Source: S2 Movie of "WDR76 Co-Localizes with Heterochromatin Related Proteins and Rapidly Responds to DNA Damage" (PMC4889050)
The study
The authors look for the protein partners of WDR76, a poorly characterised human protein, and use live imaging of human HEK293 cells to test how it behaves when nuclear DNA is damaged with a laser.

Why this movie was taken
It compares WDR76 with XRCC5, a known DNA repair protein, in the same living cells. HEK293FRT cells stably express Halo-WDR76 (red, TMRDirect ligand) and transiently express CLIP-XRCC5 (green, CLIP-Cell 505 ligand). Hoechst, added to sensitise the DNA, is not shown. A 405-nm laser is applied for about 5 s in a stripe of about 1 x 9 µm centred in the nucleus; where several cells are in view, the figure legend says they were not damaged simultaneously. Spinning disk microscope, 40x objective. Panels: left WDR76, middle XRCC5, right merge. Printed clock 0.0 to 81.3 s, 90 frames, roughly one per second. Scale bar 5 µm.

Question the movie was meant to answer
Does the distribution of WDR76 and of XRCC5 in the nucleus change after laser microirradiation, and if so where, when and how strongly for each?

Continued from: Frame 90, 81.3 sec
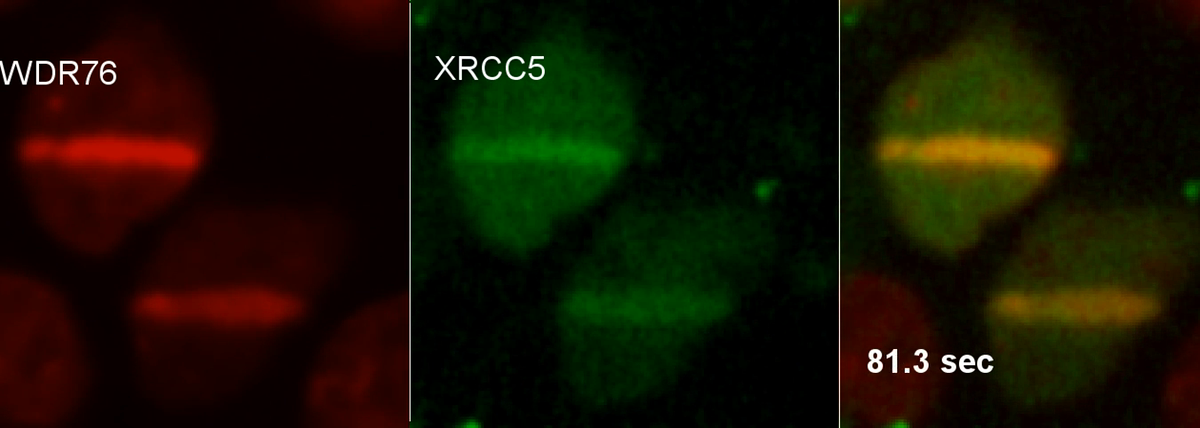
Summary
In the resting nuclei (0.0 s), XRCC5 was nearly uniform and WDR76 patchier. Both dimmed in the upper nucleus at 3.7 s and in the lower at 7.3 s, probably bleached by the damaging laser: WDR76 mostly along the path, XRCC5 almost evenly. Ku is known to load onto broken DNA ends. An XRCC5 trace was present in the upper nucleus at 3.7 s, and a faint line in the lower by 8.2 s. WDR76 first refilled its bleached path, then rose above its surroundings at 4.6 s in the upper nucleus and about 9.1 s in the lower. It loaded strongly until about 22-33 s. Nucleoplasmic WDR76 fell meanwhile, but the total in each nucleus barely changed, so a mobile pool was captured on damaged chromatin. XRCC5 gained quickly for a few seconds, then slowly for about a minute, from about 1.4 to 1.7 times its flanks. Both stripes persisted to 81.3 s without visible net release.

The clock probably omits a roughly 5-s pause at each irradiation, including some spent on cells out of view. Both nuclei jump together at 11.9, about 16 and 21.9 s, so loading times on the clock are minimum values.

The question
Yes: both proteins redistribute to the laser path, only in irradiated nuclei. XRCC5 appears first, within a second on the clock of the inferred hit; WDR76 follows it by 1-2 s in both nuclei, though bleaching may exaggerate that lag. WDR76 becomes much more concentrated relative to its nucleoplasm, whereas XRCC5 forms a weaker line over abundant nucleoplasmic protein. The frames at 0.0, 6.4 and 21.9 s show recruitment, and those at 54.8 and 81.3 s show retention. The movie clearly answers whether and where, but only partly when and how strongly: there are two nuclei, the clock omits the laser pauses, bleaching masks early arrivals, the upper WDR76 display saturates, and brightness cannot be compared between tags.

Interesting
1. Nucleoplasmic WDR76 falls by about a third after the bleaching step as its stripes grow, while the nuclear total stays within about 10% and undamaged neighbours in full view hardly dim. One lesion captures a large share of the mobile pool. I am confident of the redistribution, less so of its exact size. Photoactivating WDR76 away from the stripe would test transfer; photobleaching the stripe would measure exchange.

2. A WDR76 focus in the upper nucleus weakens but survives, and WDR76 is initially prominent in XRCC5-poor patches of the lower nucleus. Some WDR76 may occupy distinct compartments, possibly nucleoli in the case of the patches, since tagged canine Ku80 is excluded from nucleoli (PMC5715343). Human WDR76 gathers in nuclear foci under replication stress or proteasome block (PMC4389229), but whether this focus is one is a guess. Nucleolar and nuclear-body markers, with photobleaching of the focus, would test it.

3. WDR76 has a persistent weaker segment toward one end of each stripe. XRCC5 averaged over several frames dips at the same place in the upper nucleus and is weaker around it in the lower. Less DNA or a lower laser dose there is the simplest reading, rather than something specific to WDR76. My confidence is moderate. Chromatin and damage markers with repeated, rotated stripes would separate these.

